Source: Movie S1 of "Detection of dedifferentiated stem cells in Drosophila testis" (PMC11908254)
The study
The authors build genetic marking tools meant to label germline cells that have begun to differentiate, so that any that later return to the stem cell niche can be recognised. They test the tools by long-term live imaging of dissected adult testes and by modelling.

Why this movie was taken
It checks when and where the marker switches on. The Bam promoter drives the recombinase FLPD5, which removes a stop cassette so that the cell permanently expresses GFP (green). If this is Movie S1, the reporter is nos>>GFP; Movie S2 uses membrane-tagged nos>>mCD8GFP. The Movie S1 legend itself names both. Vasa-mCherry (magenta) marks germline cells. Single panel; the hub, the cluster of non-dividing cells that germline stem cells surround, is labelled. The arrowhead marks a cell the authors followed. Z-stacks were taken every 10 min; printed clock 0 to 530 min. Scale bar 10 µm.

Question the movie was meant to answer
Does GFP signal change in any germline cell during the recording, and if so when, and where relative to the hub?

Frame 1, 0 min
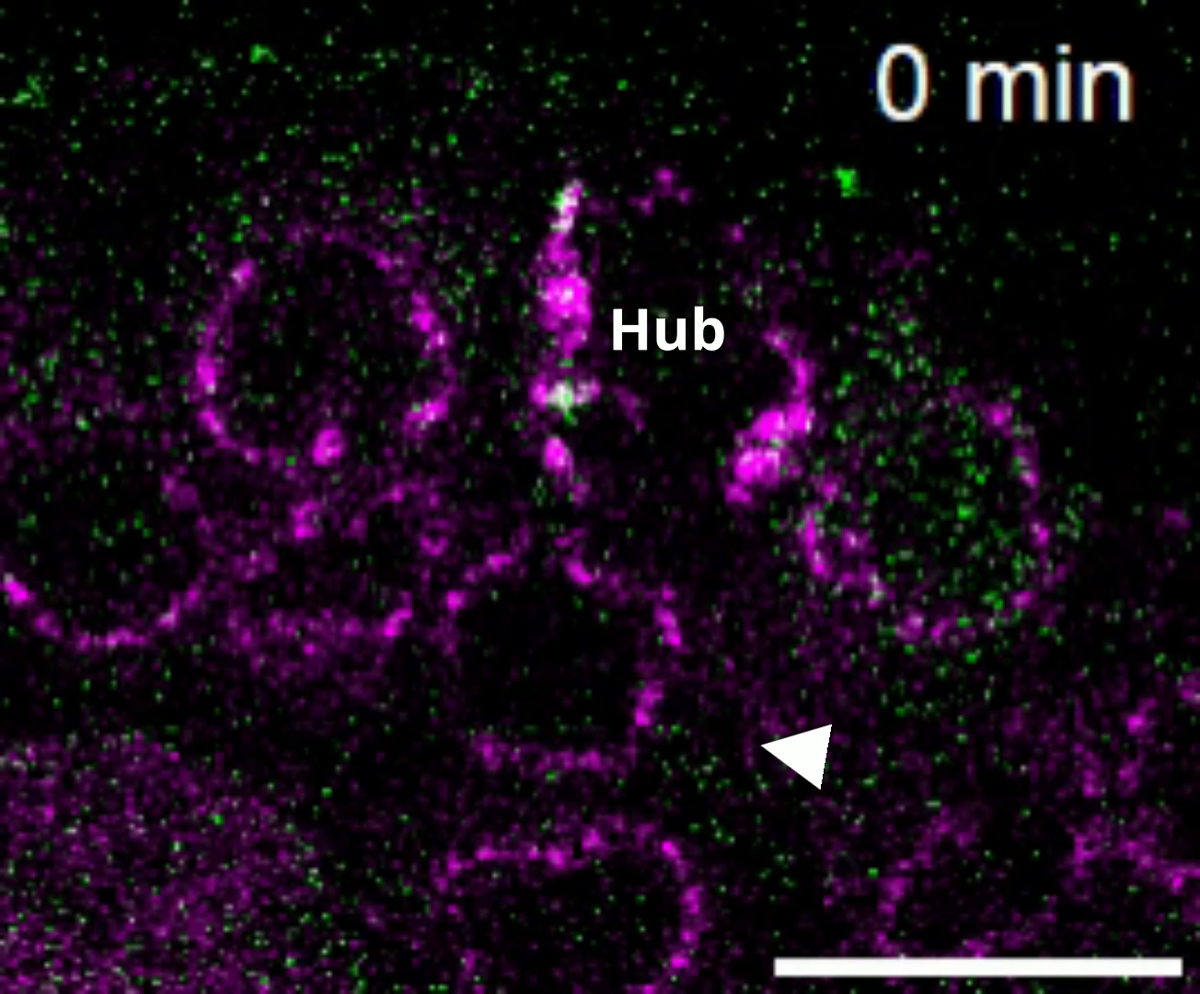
At the tip of the fly testis, germline stem cells (GSCs) attach to the hub, whose signals, with those of neighbouring somatic cells, support their maintenance. From other work, BMP signalling represses *bam* in GSCs. A GSC normally divides to leave one daughter at the hub and displace the other, a gonialblast, whose descendants divide as interconnected spermatogonia and switch on *bam*, by the 4- to 8-cell stage [PMC6070334]. Spermatogonia can also break apart and return to the hub as stem cells. The marker is meant to expose that history: the Bam promoter drives FLPD5, which cuts out the stop cassette, a heritable DNA change that lets the nos reporter make GFP. The test is whether recombination waits until cells have left the niche.

Vasa outlines round germline nuclei as broken perinuclear rings, consistent with nuage, the RNA-protein granules on the nuclear envelope. Several such cells surround the Vasa-poor hub, and dense Vasa patches border it, probably in GSCs at the interface. The arrowhead appears to indicate the cell at the hub's inner edge, away from the testis tip, whose nucleus is about 5–6 µm wide and shows no GFP above noise. One germ cell beside the hub already carries weak GFP: its signal fills the Vasa ring, about 6 µm across, at several times the level in the other ringed nuclei. It was therefore probably marked before recording began; one plane cannot show how.

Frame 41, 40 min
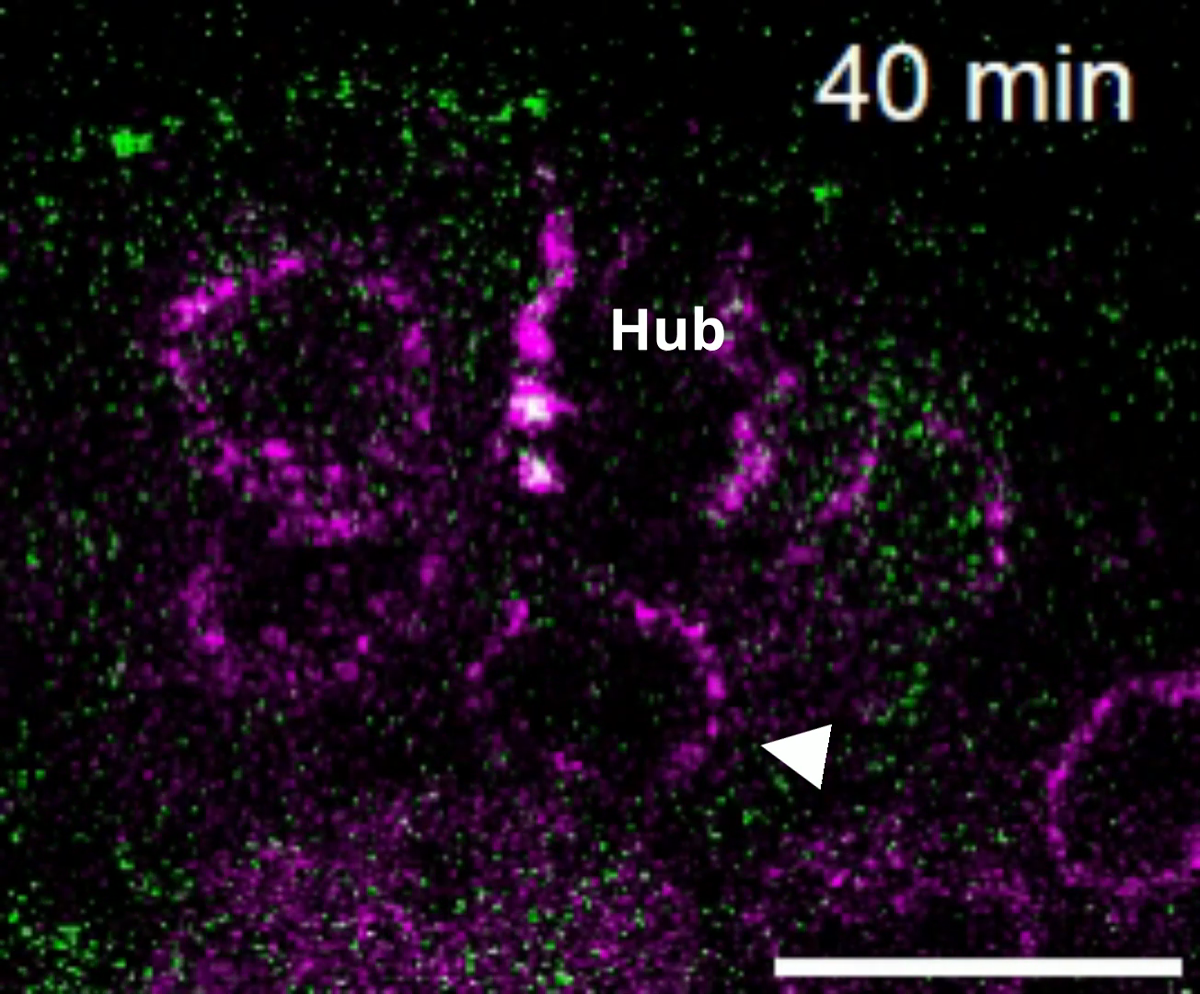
The niche holds steady over these 40 minutes, and no germ cell clearly switches on the reporter. The arrowhead cell's nucleus stays as free of GFP as at the start, so it has probably not recombined, or has not yet made visible GFP. After FLPD5 cuts out the stop cassette, GFP still has to be transcribed, translated and matured, so the signal would lag behind *bam* activity.

The germ cell beside the hub keeps its weak GFP at every time point without brightening, always several times above neighbouring nuclei. That fits stable low-level reporter made earlier rather than a new switch. Near the testis tip, a GFP patch 2–4 µm across appears at 10 min and is gone by 20 min. Such a brief visit is too fast for synthesis and loss of GFP, so labelled or autofluorescent material probably crossed the plane.

Dense Vasa persists along the hub border, as expected if GSC nuage stays concentrated on that side. Its brightest spots also appear in the GFP channel, perhaps through autofluorescence or bleed-through, and the adjoining cells do not fill with GFP. Perinuclear rings fade and reappear with small shifts of cells or focus; no division is evident.

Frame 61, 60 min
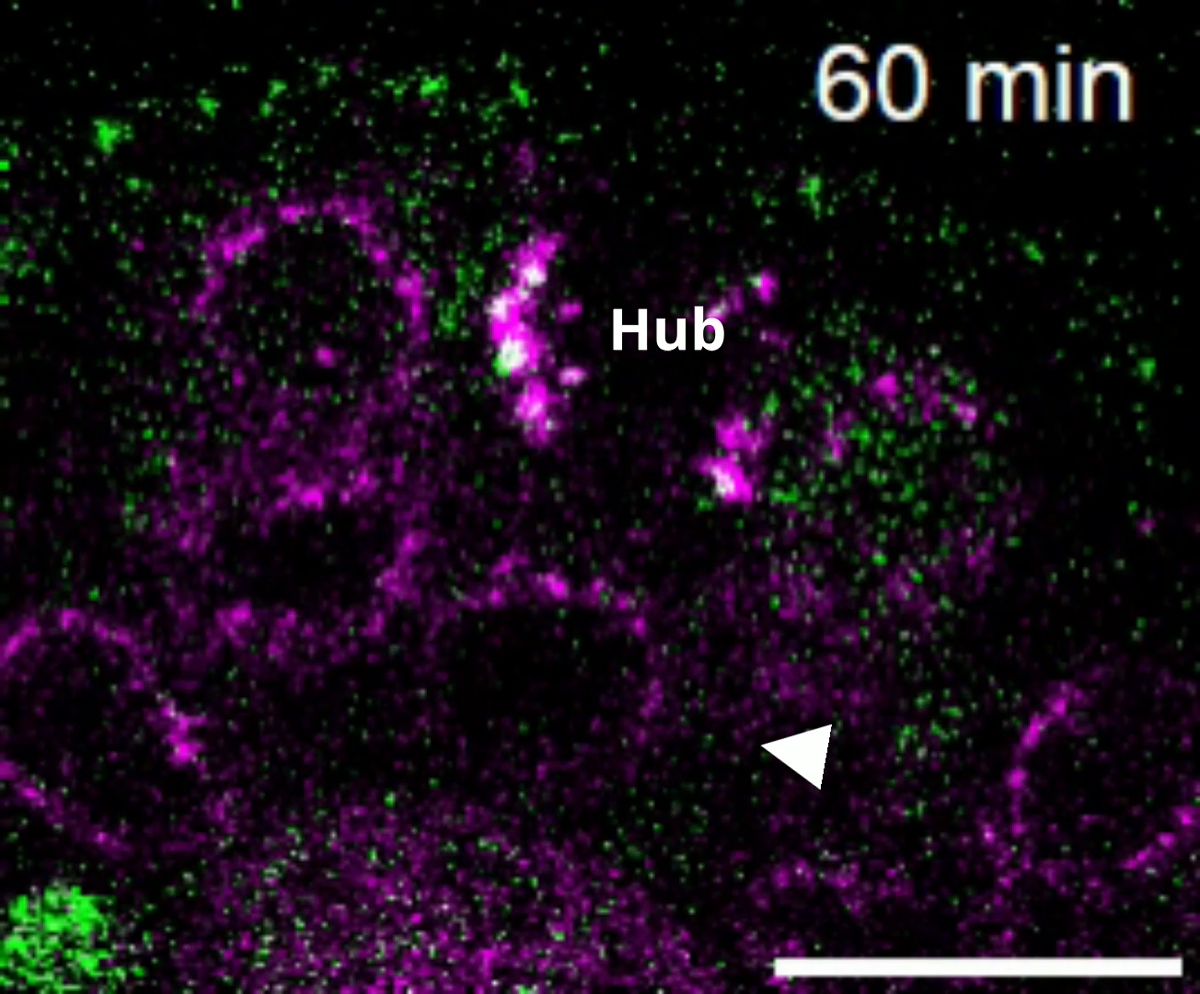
A GFP-bearing cell now lies about 15–20 µm from the hub, beyond the germ cells that border it, fitting a marker that switches on after cells leave the niche. The same spot held only a faint haze at 40 and 50 min, then a dense patch about 3 µm wide at 60 min. Such a jump in 10 min is probably too fast for recombination plus new GFP synthesis. A perinuclear Vasa ring also comes into view nearby as other rings shift, so an already labelled cell, probably a spermatogonium, more likely moved into the plane. No Vasa ring outlines it, so its germline identity is inferred from the nos reporter.

Near the hub, the arrowhead cell's nucleus remains free of GFP. The neighbouring germ cell keeps its weak nuclear GFP, far below the distant cell's signal and without clear brightening, but still well above other nuclei. That favours a low, stable level of reporter over general background.

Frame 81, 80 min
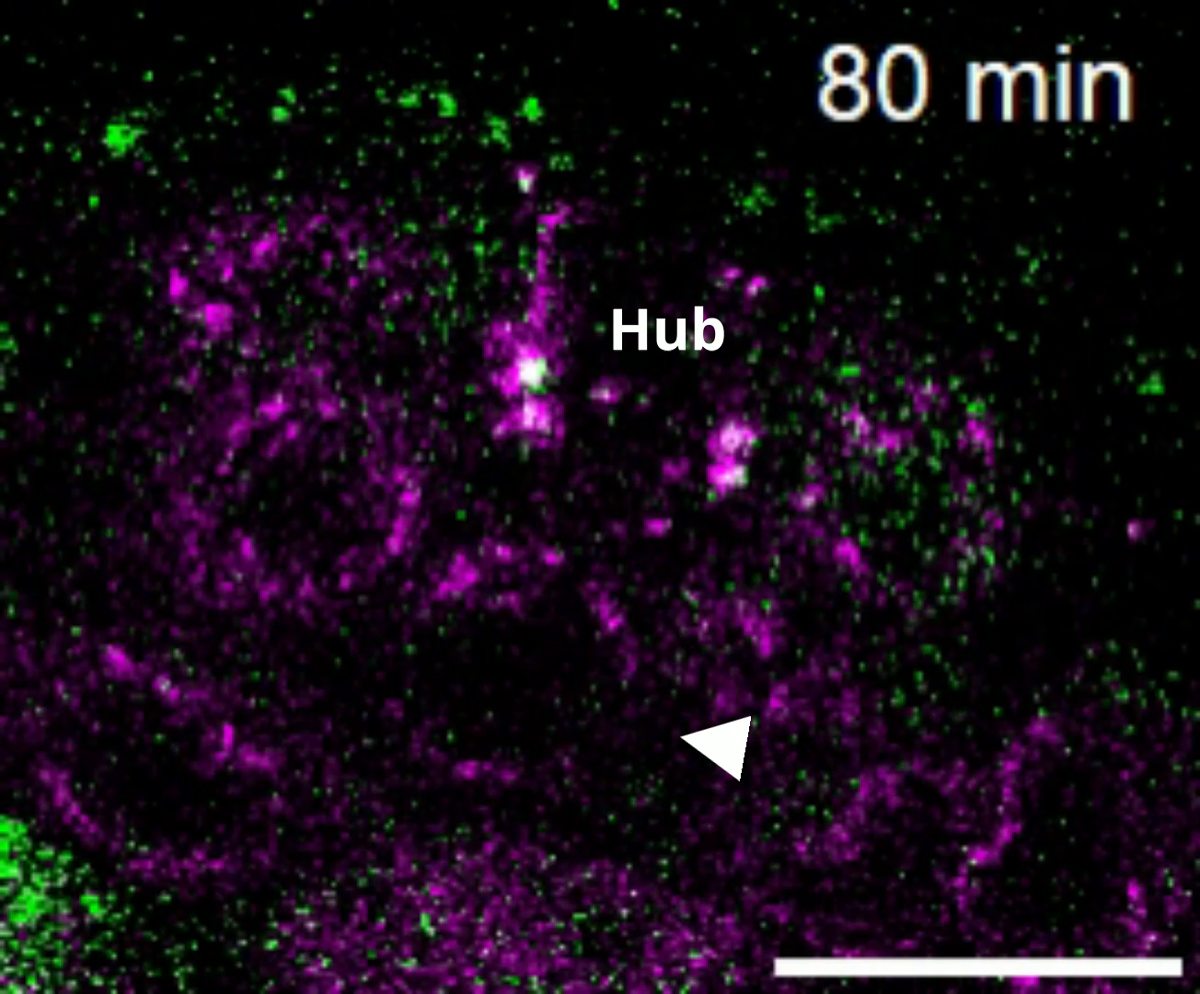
The marker's spatial pattern holds: strong GFP stays in the cell away from the hub, and no germ cell at the niche switches on. The distant cell keeps its dense GFP at 70 and 80 min while drifting toward the edge of the view. That persistence fits a cell carrying stable, already made GFP, and supports the earlier reading that it moved into the plane rather than switching on at 60 min.

The arrowhead cell's nucleus is outlined by a nearly complete Vasa ring at 70 min, about 5–6 µm across, and remains free of GFP. By 80 min the ring is fragmented and fainter, as are those of several neighbours, so a focal shift is likelier than nuclear envelope breakdown; no daughters appear.

The germ cell beside the hub keeps its weak haze inside clearer Vasa patches without brightening. Along the hub, GSC nuage draws into more compact clumps, perhaps through remodelling or a change of plane.

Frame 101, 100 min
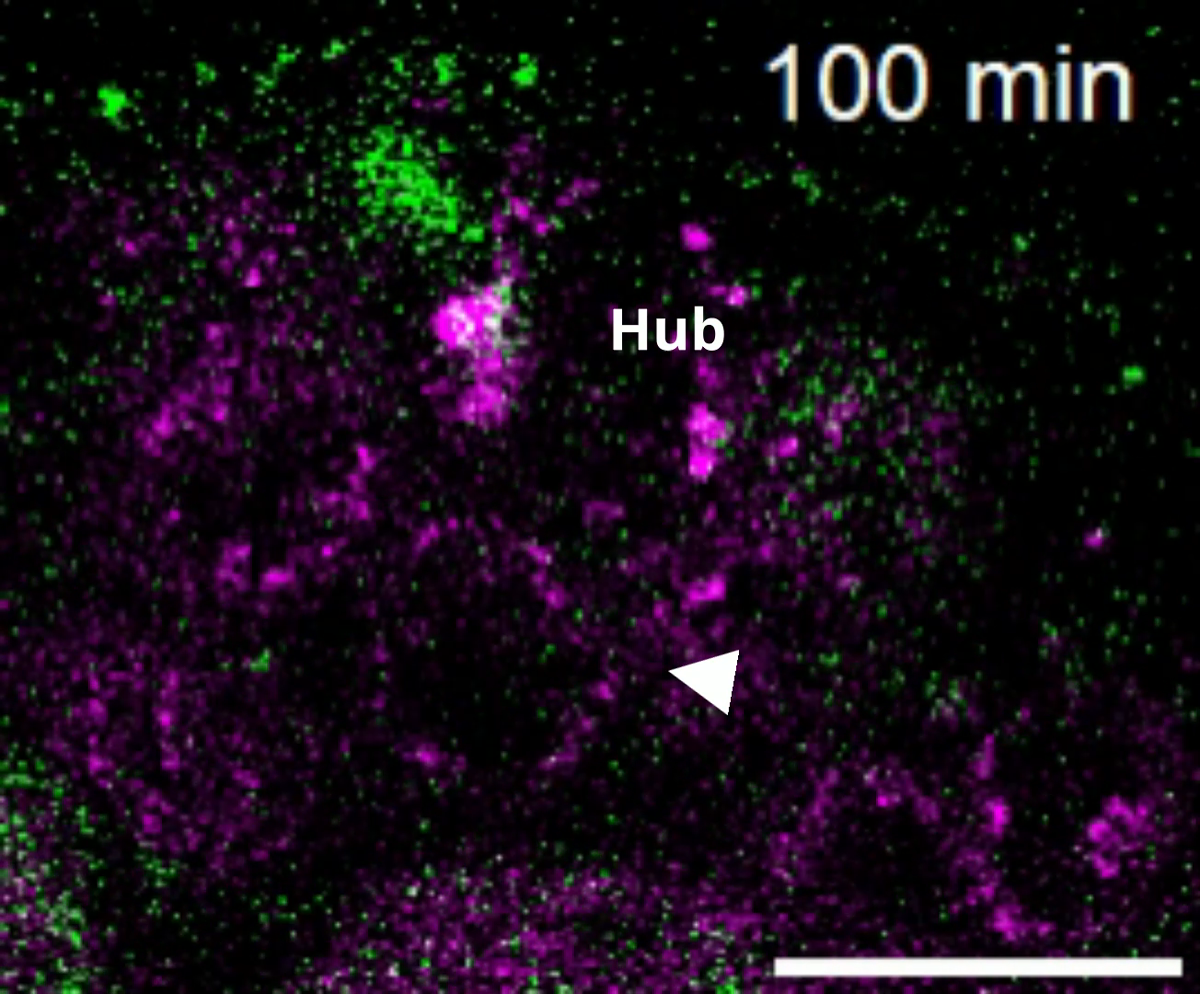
A patch of GFP sits near the testis tip again, as it did briefly at 10 min, but probably not because *bam* has just switched on in a GSC. It is about 2.5–4 µm across, a few micrometres from the hub on the testis-tip side, and absent at 90 min. As at 60 min, that is very fast for recombination and GFP synthesis, and the earlier visit to the same region also suggests a labelled structure drifting through the plane. The distant labelled cell, still bright at 90 min, dims by 100 min while Vasa rings blur, so a plane change more likely brought GFP into view. With no Vasa ring around it, it could be part of a labelled germ cell or non-germline fluorescence; persistence would help decide.

The arrowhead cell's nucleus remains GFP-free inside a patchy Vasa rim, and the weakly labelled germ cell beside the hub does not brighten consistently.

In the Vasa clump beside the hub, GFP-channel signal now lies along the edge rather than on the brightest Vasa, which weakens my earlier bleed-through suggestion.

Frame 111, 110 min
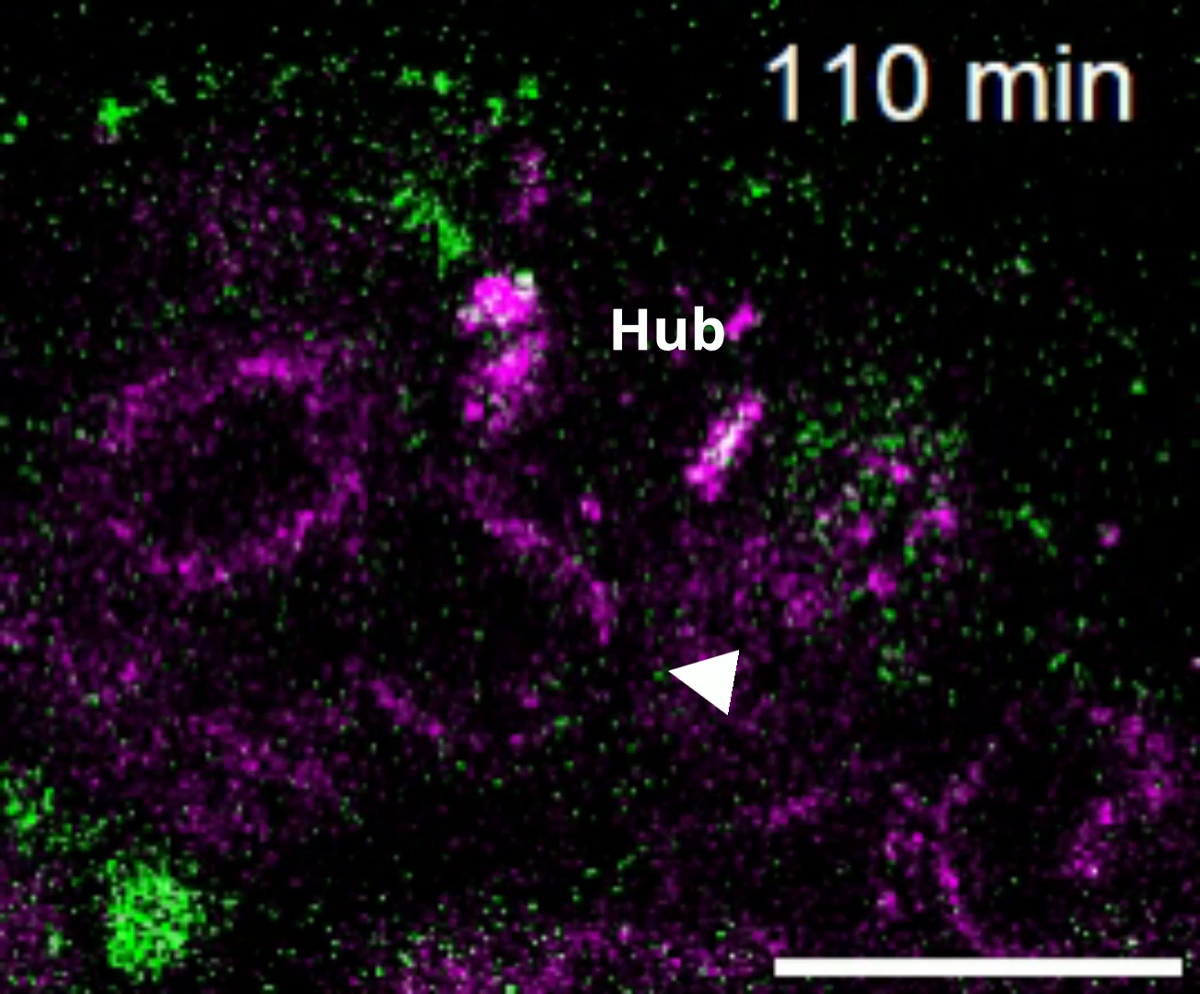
The niche shows no new switch-on. The GFP patch on the testis-tip side shrinks to a narrow streak just as the distant labelled cell, about 18 µm from the hub, regains dense GFP and perinuclear Vasa comes back into focus. GFP is stable, so opposite changes within 10 min fit a plane shift rather than loss in one cell and synthesis in another. The distant signal is only 2–3 µm wide and lacks a Vasa ring. It could be a slice through a labelled spermatogonium, but its germline identity remains unproven.

The arrowhead cell's nucleus stays GFP-free between arcs of perinuclear Vasa, and a neighbour shows a broad ring about 6 µm across, typical of an undivided germ nucleus. The germ cell with the haze does not brighten.

Along the hub border, one Vasa clump now forms a short bar whose brightest part overlaps GFP-channel signal, so bleed-through or autofluorescence remains possible, despite the offset seen at 100 min.

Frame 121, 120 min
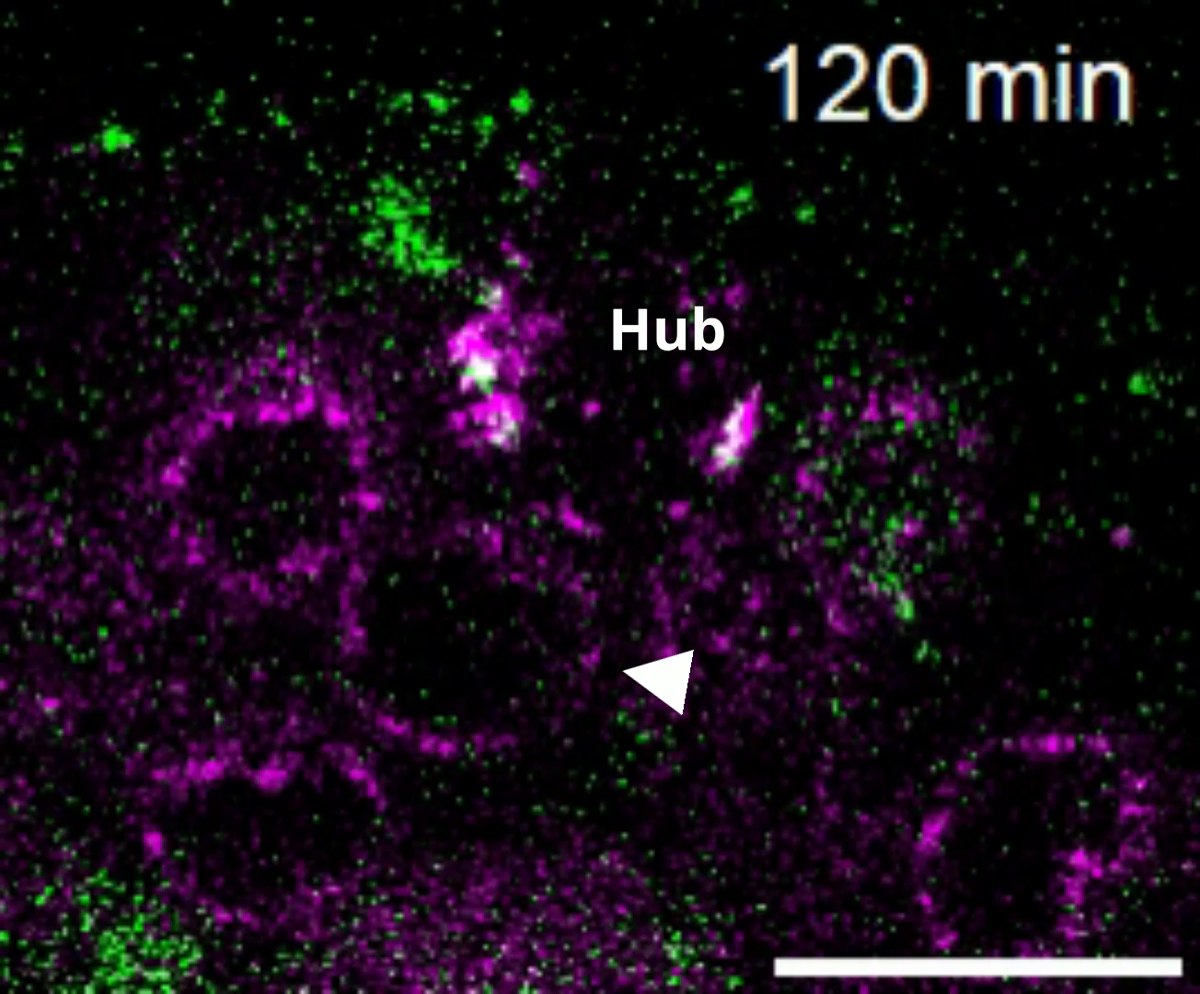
The niche still shows no switch-on, but the GFP near the testis tip now looks like a lasting structure. It widens again to about 2–2.5 µm where it appeared at 100 min and thinned at 110 min, while the distant cell's dense GFP becomes diffuse. This second opposite swing again fits stable signal moving through the imaged plane. Without a Vasa ring, the tip patch could still be non-germline.

The arrowhead cell's nucleus is framed by a fragmentary Vasa rim about 5–6 µm across and remains GFP-free, with no sign of division. Perinuclear Vasa also outlines a nucleus between it and the distant cell, again without filling by GFP. The germ cell with the haze shows a slight concentration at its edge, too small to call a switch.

Beside the hub, GFP-channel spots now sit within Vasa clumps that had little overlap at 110 min. This changing ratio argues against simple bleed-through, leaving autofluorescent granules as one possibility.

